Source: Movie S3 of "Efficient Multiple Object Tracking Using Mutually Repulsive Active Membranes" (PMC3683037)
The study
The authors develop software that follows crowded objects by fitting each with an open elastic line (contour) that repels its neighbours, and test it on walking flies and gliding bacteria.

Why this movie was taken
It is the bacterial test. Myxococcus xanthus (strain DZ2) is confined as a single layer between an agarose gel and glass. There is no fluorescent marker: the images are bright field, preprocessed by sorting pixels into cell body, surrounding halo and background to raise contrast, so grey levels are not raw brightness. Coloured lines of 25 round control points are the software's contours, one per tracked cell; colours and numbers are labels, not reporters, and colours are reused. Contours start on cells present at the beginning; cells entering later are not added. One panel, 512 × 512 pixels, about 41 × 41 µm. Filmed at 1 frame per second for 2000 s; every fifth frame is shown (5 s apart). No clock or scale bar.

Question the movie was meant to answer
How do individual cells move in a dense layer, and how well do the contours follow them over time?

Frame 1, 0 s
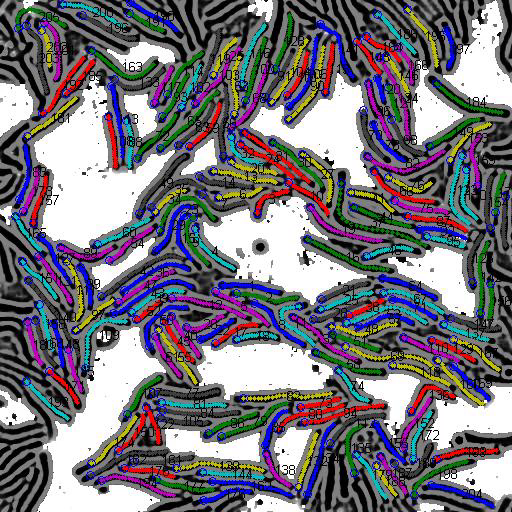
Myxococcus xanthus is a rod-shaped soil predator that glides along its long axis without flagella. From other work, it has two engines: Agl-Glt complexes, which assemble at the leading pole and push against the surface at focal adhesions, and type IV pili, which extend from that pole, grip and retract. The GTPase MglA marks the leading pole and MglB the rear. Frz signalling makes them swap, on average about every 10 min in rich medium [PMC11754464], so a cell reverses without turning round. Here agarose presses wild-type-like DZ2 cells into one layer, so neighbours must slide past, follow or block each other, which tests both the cells' traffic rules and the contours' ability to keep each identity.

At the start, the cells already form a connected network of rafts, one to several cells wide, around cell-free gaps. Most are about 4–7 µm long and lie parallel to their neighbours, as expected when flexible rods collide and align, perhaps helped by shared slime trails. Several cells arch sharply where streams turn, showing how readily the body bends. Rafts meet at steep angles at junctions, where jams or redirection seem likely. Mottled patches are mostly small cell-free pockets that the preprocessing classes differently from open background. Beside 109 sits one pale round body, much wider than a rod, probably a cell that has lost its wall or lysed. A still frame cannot reveal who is moving, or which pole leads.

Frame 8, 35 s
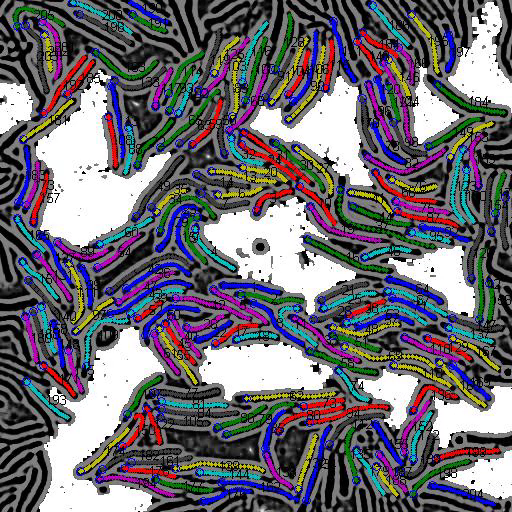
Over these 35 s the cells glide slowly lengthwise while the network keeps its shape. Cell 54 slides roughly 1 µm along its own axis, whereas 60 beside it barely advances. Cell 10 moves about 1 µm into the stream below it. In the raft to its right, 37 shifts about 0.5 µm in the opposite sense to nearby 95, which moves about 1 µm, so aligned neighbours need not share a leading pole. These cells approach 2 µm/min, within the range known for Agl-Glt-driven gliding, but the strongly bent cells and those at crowded junctions have hardly moved. Contact and adhesion probably hold many in place, or their engines may be idle. I see no clear reversal.

The gap between the lower rafts turns mottled abruptly by 5 s without cells entering, so the texture shows how pixels are classified, not cells moving in.

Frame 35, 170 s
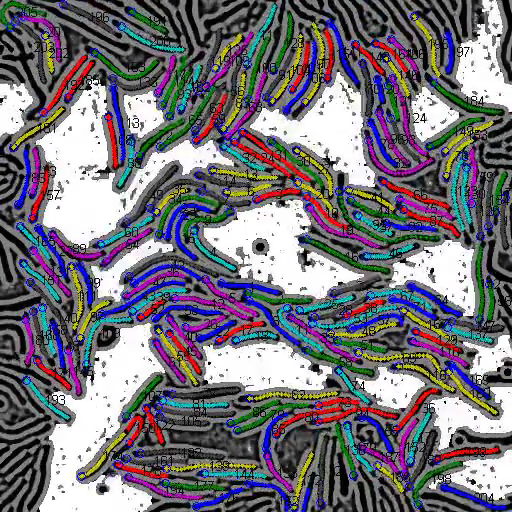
The junctions are carrying traffic, not only jamming it. Cell 20 threads rightward through the meeting point of two upper rafts and joins the stream behind 10, covering about 4 µm in 135 s (roughly 2 µm/min). Cell 3, first bent into the central gap, straightens against the raft by 60 s and stays aligned, consistent with steric contact or adhesion steering a flexible body while its motor pushes it lengthwise.

Strong bending does not prevent gliding either: in the arch, the cell inside the bend beside 4 slides up and hooks its upper pole into the gap, while 4 stays nearly still. Propulsion therefore differs between touching neighbours.

Cell 72 may offer the first reversal. Its lower pole advances about 1 µm toward the gap until roughly 80–100 s, then withdraws about 2 µm without the cell turning round. A Frz-triggered MglA/MglB polarity switch would explain this, but pilus pulling or drag by neighbours could too.

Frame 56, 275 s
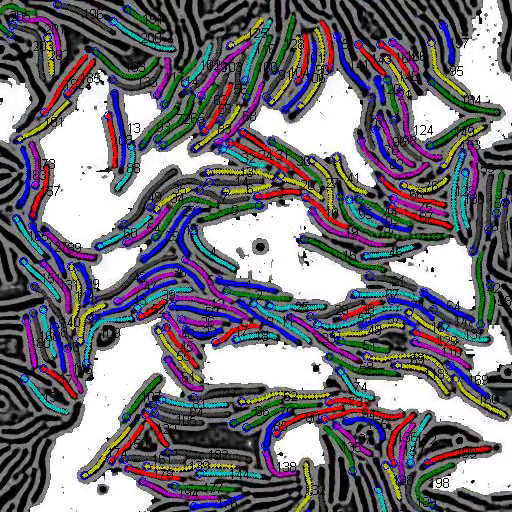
The cells are rewiring the network locally, by gliding across gaps and backing out of crowded places. Cell 20, which had threaded rightward into the upper junction, has withdrawn about 1.3 µm without turning round, while cell 27 slides down into the junction. This reversal candidate is clearer than 72's: a Frz-triggered swap of MglA and MglB would explain it, although 27 may have pushed it back. Nearby 41 also leaves its raft, upper pole first, into the gap above.

In the arch, one bent cell slides about 2.5 µm down its left leg, straightening as it leaves the bend, and bridges to the raft below. Cell 61 crosses another gap, meets the lower raft near 190 s, slips sideways along it, then stalls by 240 s, so contact redirects its pole before blocking it.

Streams remain two-way: 5 climbs steadily, about 2.5 µm, and 2 slips left past nearly stationary 1, suggesting lateral adhesion is weak enough for shear.

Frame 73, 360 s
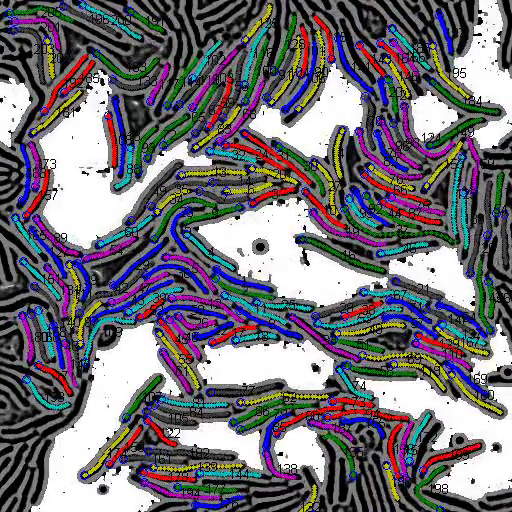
Persistent gliding is now closing and reopening links between rafts. Cell 54 slides out of the upper-left raft beside 60, covering about 3.5 µm (roughly 2.5 µm/min), and reaches the junction near 89 by about 330 s, sealing the small gap below. That gap turns mottled at once without cells entering, supporting enclosure as the cause of the texture. Conversely, 182 withdraws about 1 µm and the mottled gap above it clears, probably because it reconnects to open space.

Cell 20 withdraws another 2 µm or so behind similarly moving 13, while 27 hardly advances. This weakens the idea that 27 pushed it and favours a sustained polarity reversal, probably through Frz and MglA/MglB, although pili could also pull. Cell 41 extends about 2 µm farther into its gap, swinging upright against 27.

Cell 55 slides down past 61 to meet the lower raft as 61 shifts aside, so contact forces redistribute neighbours even after one stalls.

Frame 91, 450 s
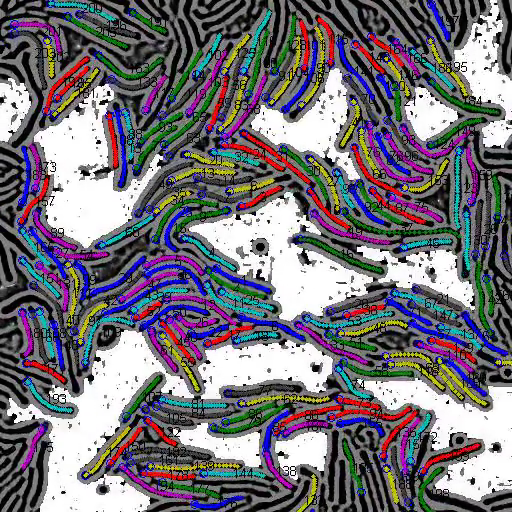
Cell 20 is now in sustained motor-driven retreat. It backs out of the upper junction by about 5 µm in 90 s (over 3 µm/min, faster than before) and slides along the upper side of 13, which shifts only about 1 µm. Because 20 overtakes 13, its neighbour cannot simply be dragging it. A stable MglA/MglB polarity swap is more likely, driving Agl-Glt gliding, pilus pulling or both. The speed-up probably reflects fewer cells in its way.

Cell 41 creeps up about 1–2 µm and swings its lower pole off 27. As that contact breaks, the mottled pocket beside it joins the open gap and clears by 450 s, again supporting enclosure as the cause of the texture.

Cell 54 pushes deeper into the left junction while 60 stays put. At the lower left, a tracked cell appears to leave the upper raft and follow the gap's edge to the lower one, and a cell-free gap opens between the rafts. Departing cells can thus cut links, although that contour's identity is less certain.

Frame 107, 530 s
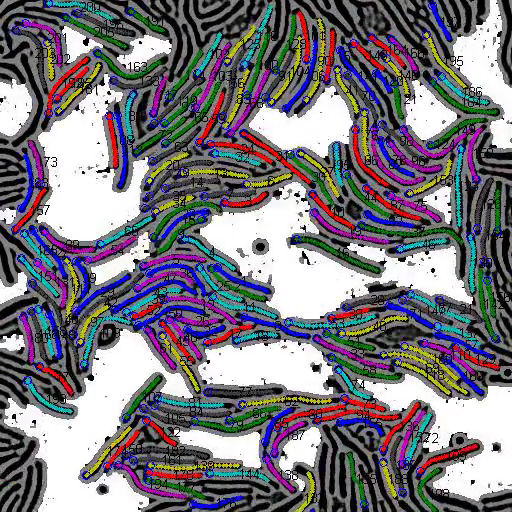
Cell 54 now gives the clearest reversal so far. After minutes of gliding toward the left junction, it backs out about 2 µm without turning round. It slides along 60, which stays put and so cannot be dragging it. A Frz-triggered MglA/MglB swap fits, though pushing from the junction remains possible. The gap below clears as 54 retreats.

Cell 20 keeps retreating, about 3 µm, and follows the raft's curved edge. Cell 13 beneath it now slides about 1 µm the opposite way, further evidence against dragging.

Cell 41 completes its crossing: it climbs about 2.5 µm and aligns beside 70, with another cell following behind it. Contact, pili or a slime trail could guide the follower.

At the upper-right junction, 95 glides up about 2 µm and 44 shifts less, while 92 moves down, opening a new pocket between them. Opposing polarities can therefore loosen packing as well as jam it.

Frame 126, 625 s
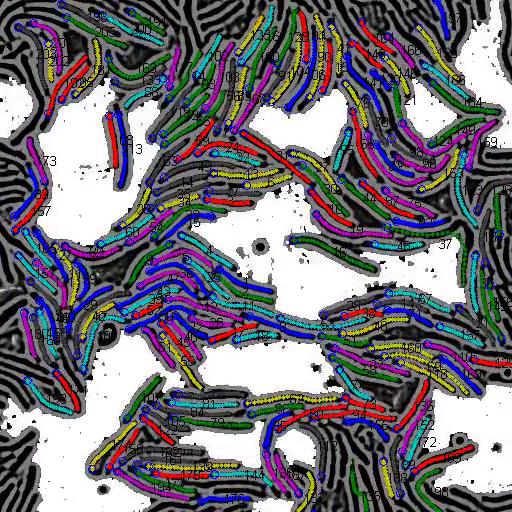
One cell is losing its rod shape at the tip of the lower-left raft. Cell 174 keeps an even width until 560 s; by 565 s its free pole has ballooned to nearly twice that width and turned much paler, and by 625 s the swelling spreads up the body. A local failure of the peptidoglycan wall, leading to a spheroplast or to lysis, is the likeliest reading; the trigger is not visible.

Elsewhere, reversed cells keep gliding for minutes and rebuild the raft edge. Cell 54 backs out another 3.5 µm (about 2 µm/min) along motionless 60, while 20 slides about 5 µm the other way, rounding the raft edge to align on 60's opposite side. So long a retreat fits a sustained MglA/MglB polarity swap better than a push from the junction, though polarity itself is not visible. Cell 63 follows 20 down the same edge, perhaps along its slime trail. A cell from beside 15 slides down and bridges the gap to the lower raft, and that gap turns mottled by 610 s.

Nearby, 72 withdraws about 2 µm, and bent cell 88 leaves the group hanging in the upper-left gap, curving into the raft above. The pair left behind, 108 and 113, hardly moves in this interval although nearly isolated, so crowding alone does not explain immobility: their engines may be idle, or they may hold each other.

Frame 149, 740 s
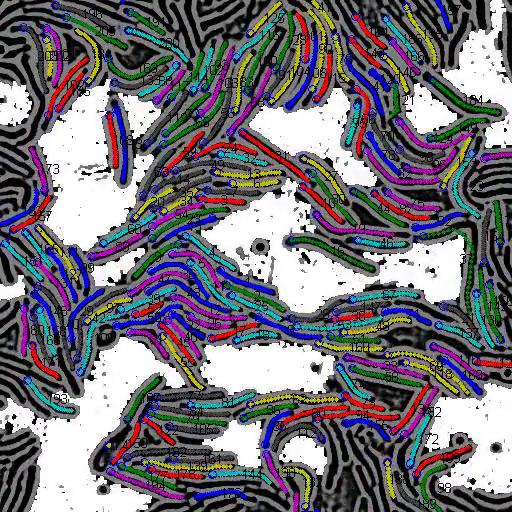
The waist between the arch and the right-hand raft now works as a two-way lane. Cells 28 and 67 glide toward the arch along its upper edge, each about 3 µm, and 160 slips about 4 µm the same way lower down (roughly 2 µm/min). Between them, 53 moves about 1.5 µm in the opposite direction. Touching cells shear past each other, so each probably follows its own MglA-marked pole rather than a shared flow.

Cell 81 advances about 1.5 µm until it meets stationary 62, and its leading end bends onto 62's upper side: contact redirects a flexible cell that is still pushing. Cell 112 curls tightly around the small gap beneath the lower raft.

Cell 174 goes on swelling into a pale oval about 2 µm across, and from about 660 s its contour shrinks toward a point: an elastic line made for a rod cannot follow a cell that stops being one.

Cell 89 backs about 2 µm out of the left junction, reopening the gap that clears by 740 s. Cell 20 appears to shift about 1 µm back along its path, perhaps a second reversal some minutes after its first. Of the hanging pair, 113 edges up about 0.5 µm along still 108, so their contact does not lock them completely.

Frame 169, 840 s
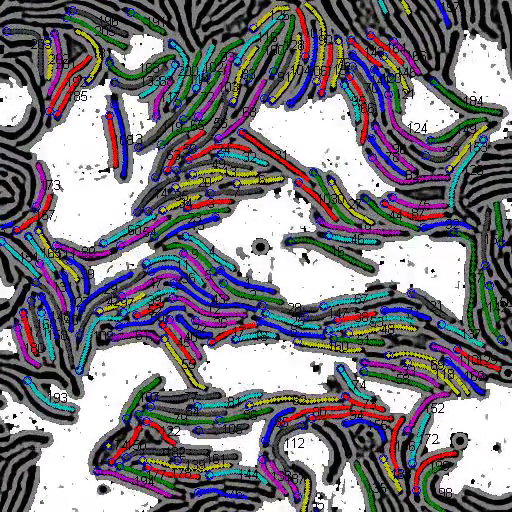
Several cells have now reversed more than once, as expected if their polarity switch cycles rather than flips once. Cell 20 retraces its path by about 4 µm (roughly 2.5 µm/min), confirming the second reversal suspected at 740 s, about 7–8 min after its first. Cell 13 beside it slides nearly 2 µm the other way, so it is not dragging 20. Cell 54 also turns back, about 3 µm toward the left junction, behind 89, which re-enters that junction. Their nose-to-tail run might reflect a contact, pilus or slime cue. Repeated Frz-driven MglA/MglB swaps probably underlie this.

At the arch crest, 9 bends over from the left while 11 slides about 3.5 µm the opposite way. Farther left, 171 climbs about 2.5 µm past descending 180.

The gap under 89 turns mottled by 775 s as the bridge closes, yet clears by 840 s with no obvious opening, so mottling is a less reliable sign of enclosure than I suggested.

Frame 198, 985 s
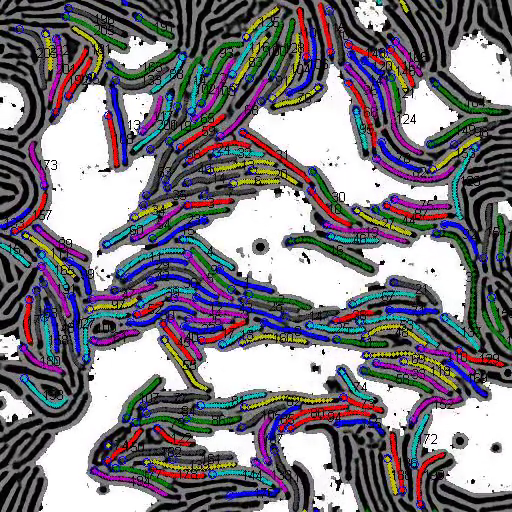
Cells gliding apart are now breaking some links between rafts. Cell 89 keeps the heading it took up near 740 s and slides a further 2–3 µm through its bridge into the left raft, stopping by about 940 s, while 54, which had followed it, turns back and draws away about 1 µm. The left junction has parted by about 935 s, joining the gaps on either side. Only 54 need have reversed, so a link can break because one partner switches polarity and the other does not.

In the waist, 160 keeps its heading for another 4 µm (about 1.8 µm/min), whereas 67 appears to back about 2 µm, so neighbours probably run on independent clocks. Cell 95, which had climbed earlier, descends about 2 µm along 66, mostly after 910 s. Of the hanging pair, 113 climbs nearly 2 µm past motionless 108.

Raft edges guide moving cells. Cell 92 bends around the right-hand corner beside 37 and heads down, and 76, leaving the upper fan, rounds its base to lie nearly crosswise beneath it. Contact or slime could steer both. At lower left, untracked cells rejoin the rafts. Beside 109, a tracked cell slides under the pale round body, so the mottled spot walled in there is that body, not an empty pocket.

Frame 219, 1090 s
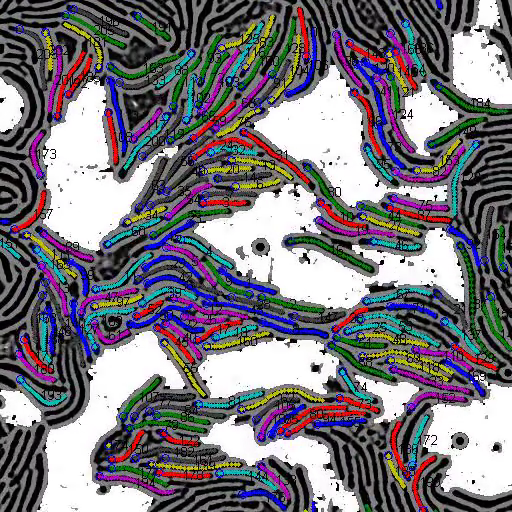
Gliding cells are now restoring links that earlier movements had cut. Cell 200 slides down about 1.5 µm to the tip of the hanging pair by about 1020 s, and the gap behind it turns mottled, again favouring enclosure; 108 stays put there while 113 edges upward. At the left junction, an untracked cell reaches 89, remaking by 1090 s the bridge that parted near 935 s. Elsewhere, 105 and its neighbours withdraw into the lower raft, severing its downward connection.

Cell 76 glides about 4.5 µm along the fan's base (roughly 2.7 µm/min) and swings from its crosswise position into line with the stream, as expected if contact steers a flexible, self-propelled rod. Likewise, 95 descends about 3 µm and bends with the raft edge.

Cell 160 keeps its heading for nearly another 3 µm and 54 keeps withdrawing about 3 µm past still 60, while 20 appears to reverse a third time as 13 slides oppositely. Unequal run lengths fit independent polarity clocks, though closely packed contours leave 20's identity less certain.

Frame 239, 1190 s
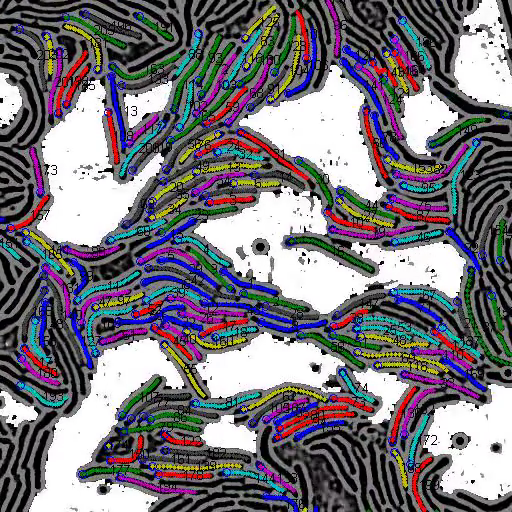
The cells are exchanging places between rafts while keeping opposite headings, as expected if each follows its own polarity. At the waist, 147 slides about 3 µm (roughly 2 µm/min) onto the right-hand raft, while 58 moves about 2.5 µm back toward the waist. By the lower-right junction, 152 bends downward as the cell beside 172 climbs about 2.5 µm past it. Antiparallel shear at these speeds favours separate Agl-Glt engines over one passive flow.

Cell 89 re-enters the remade left bridge by about 2 µm, another probable reversal. At upper right, 184's contour leaves the field and an unmarked cell occupies its path, perhaps following its slime trail, though the contour may have slipped.

Untracked cells rise from below to meet the lower raft by 1175 s, relinking it and sealing a gap that turns mottled. Yet the pocket beside the hanging pair clears by 1190 s without an obvious opening, so mottling still marks enclosure only loosely.

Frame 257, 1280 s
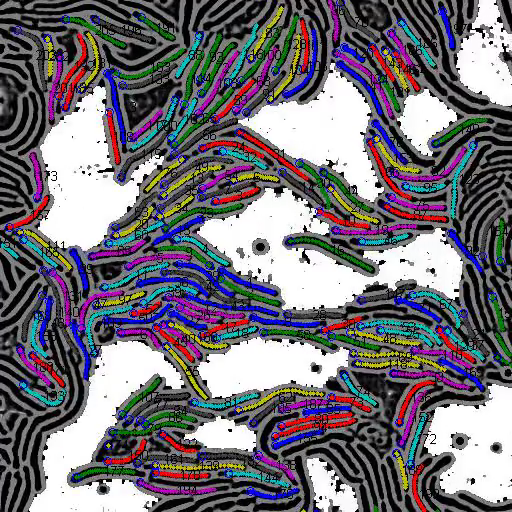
The waist still works as a two-way lane, and cells hold their headings long enough to keep rafts connected. Cell 58 glides nearly 3 µm farther toward the arch (about 1.9 µm/min) and 2 follows that sense by about 2.5 µm, while the cell beneath 2 slides some 2 µm the opposite way and 147 advances about 2 µm onto the right-hand raft. Sustained opposing runs fit a separate, stable MglA-marked leading pole in each cell.

Above, 46 slips nearly 3 µm along almost still 19, so adhesion permits shear. Cell 89 holds its heading too: having re-entered the left bridge, it glides about 2 µm on across it toward the arch, yet the bridge holds as neighbouring 99 straightens up to it.

Cell 118 slides about 2 µm onto stationary 74's tip, and the gap behind turns mottled by 1265 s, supporting enclosure. However, the pocket beneath the lower raft alternates between clear and mottled, so its texture alone cannot establish opening or closure.

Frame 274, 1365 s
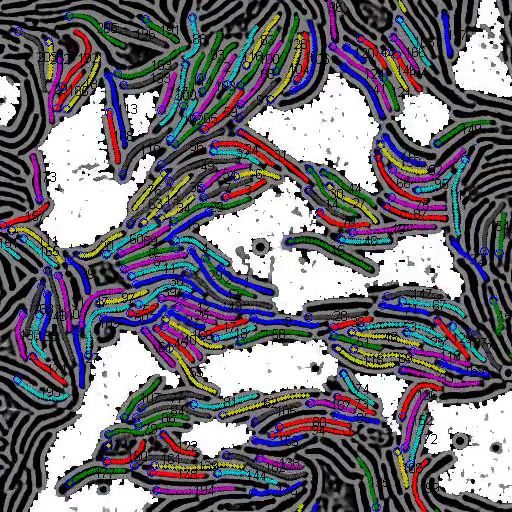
The cells are replacing one another at contacts, so the network keeps its links even as individuals leave. At the left junction, 89 continues on the same heading by about 2 µm toward the arch and the bridge parts by about 1310 s. Cell 20, from the raft above, then glides about 3 µm down beside it, and the bridge is remade by 1335 s.

Opposing runs persist: 58 continues toward the arch by about 2 µm while 28 and 147 slide 1.5–2 µm the other way. Cell 19, almost still earlier, now moves opposite to 46. In the lower raft, 85 and 155 slide in opposite directions on either side of nearly still 80, which favours separate motors with independently set polarity.

Cell 118 glides on about 2 µm toward the waist, past 74, and its leading end swings up with the raft edge, so the contact it had made opens without a reversal. Beside still 108, cells withdraw into the fan and the widened pocket clears by 1350 s, although it looks closed. Pocket size may therefore affect the mottling as well as enclosure.

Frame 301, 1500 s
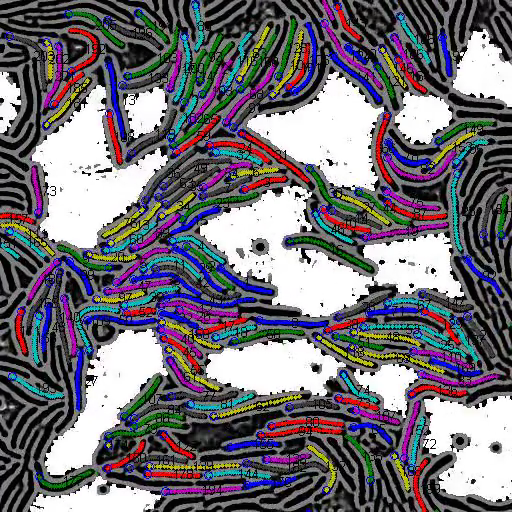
The cells are still sorting into opposing lanes, and reach between rafts as they go. Along the upper side of the waist, an untracked cell glides steadily toward the arch by about 5 µm (over 2 µm/min), while adjacent 28 slides about 2.5 µm the other way and bends up along the right-hand raft. In the lower raft, 105 and 187 move about 3 µm toward its right end as 155 moves about 2 µm oppositely, again suggesting individually set polarity.

In the cup-shaped group at upper right, one bent cell climbs the left side by about 3 µm while neighbours slide out along the right, leaving a mottled pocket where they had packed. At lower left, the cell at the raft's tip glides about 2.5 µm and curves along the facing raft, bridging the gap.

The pocket beside 155 turns mottled by 1500 s without shrinking, though it already looked enclosed, which weakens my suggestion that pocket size controls the texture.

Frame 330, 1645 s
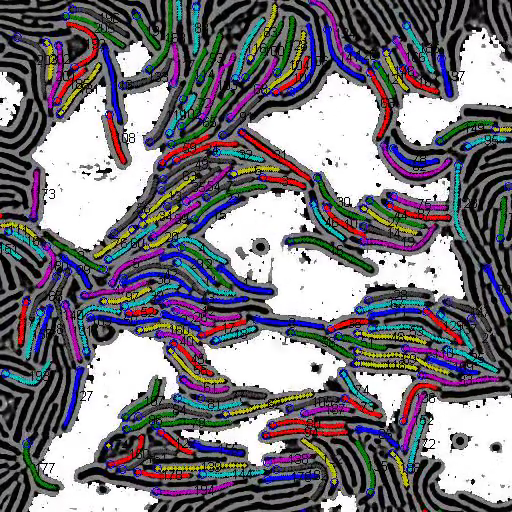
Reversals are now pulling cells back out of contacts they made minutes ago. Cell 58, which had long glided toward the arch, slides about 4.5 µm the other way (roughly 1.9 µm/min), bending beneath the right-hand raft's tip. Cell 8 lies alongside and hardly moves, so it cannot be dragging 58; a Frz-driven MglA/MglB swap is the likelier cause. In the lower raft, 187 gives up its earlier heading and backs about 4 µm past nearly still 105, and the raft begins to part from the upright cells at its right end.

Cell 177 likewise withdraws about 3 µm along the lower-left raft's edge and breaks the bridge there. In the cup-shaped group, the bent cell keeps climbing, another 4 µm or so, and joins the cells above. Its departure opens the mottled pocket, which clears, as expected from enclosure. In the upper-left gap, 113 climbs about 1.5 µm while 108 stays put, so they now touch almost tip to tip. The pocket between 155 and 80 clears suddenly between 1620 and 1645 s without an obvious opening, although 155 has been moving away, so that change probably remains classification.

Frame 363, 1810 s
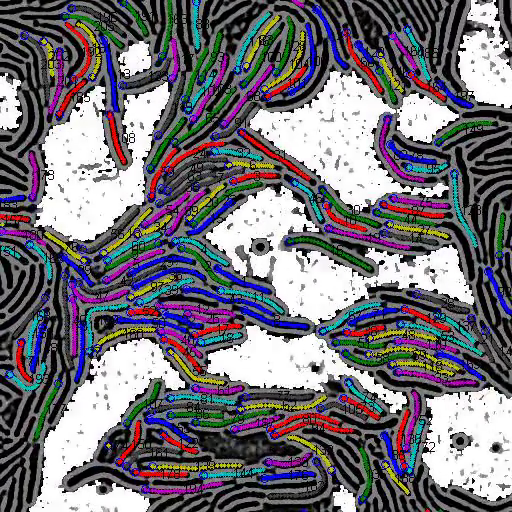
The cells are cutting long-standing bridges by gliding apart in opposite directions. At the waist, 58 slides about 4 µm into the right-hand raft (roughly 1.5 µm/min) while 8 draws back about 1.5 µm toward the arch. The link thins to a single contact and parts by 1780 s. Cell 67, on the raft's upper flank, meanwhile glides about 3.5 µm toward the arch, its leading end nearly reaching 8 by 1810 s. Cell 11 slides about 4 µm past almost still 1, so separate motors remain likelier than a shared pull.

At upper right, a cell linking the raft to the cup withdraws upward by about 4 µm. That bridge breaks between 1700 and 1730 s, and 82 climbs the cup's left side. Cell 177 keeps its retreat, about 5 µm, into the left raft.

In the lower raft, 155 continues leftward by about 4 µm and 187 by nearly 6 µm (about 2 µm/min). The pocket beside them turns mottled after 1780 s without clear closure, again probably classification. Cell 108 stays still, so immobility can persist beside open space, while 113 above it creeps up about 0.5 µm.

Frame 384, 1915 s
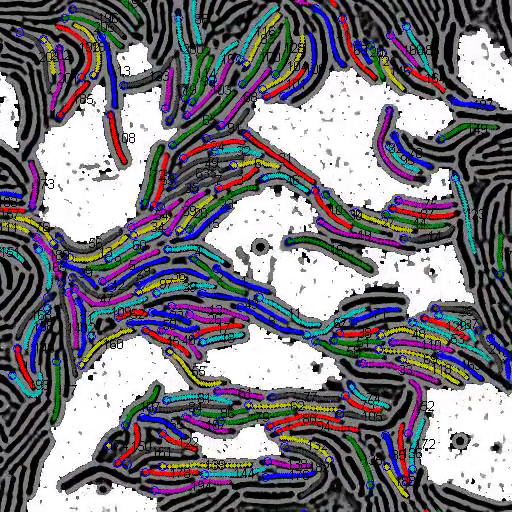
The cells are rebuilding the waist bridge that parted near 1780 s, this time by overlapping side by side. Cell 67 meets 8 tip to tip early on. Cell 11 then glides about 3 µm along 8 (roughly 1.7 µm/min), and 58 and 33, below 67, advance 2–3 µm toward the arch, so by 1915 s the contact is several cells wide. In the right-hand raft, an untracked flank cell also heads toward the arch past nearly still 71, while 28 and 129 slide away, opening a notch between them. Separately set MglA/MglB polarities would explain such opposite pulls among neighbours.

Below that raft, 152 climbs about 1 µm as an untracked cell slides along the underside. Together they close the channel beside 74 by about 1845 s, and it turns mottled, as enclosure predicts. Cell 187 continues nearly 4 µm leftward. The pocket it leaves clears abruptly by 1900 s though still apparently closed, so that change is probably classification.

A cell from the fan descends about 2.5 µm along the arch's left leg, while 108 stays still in the upper-left gap.

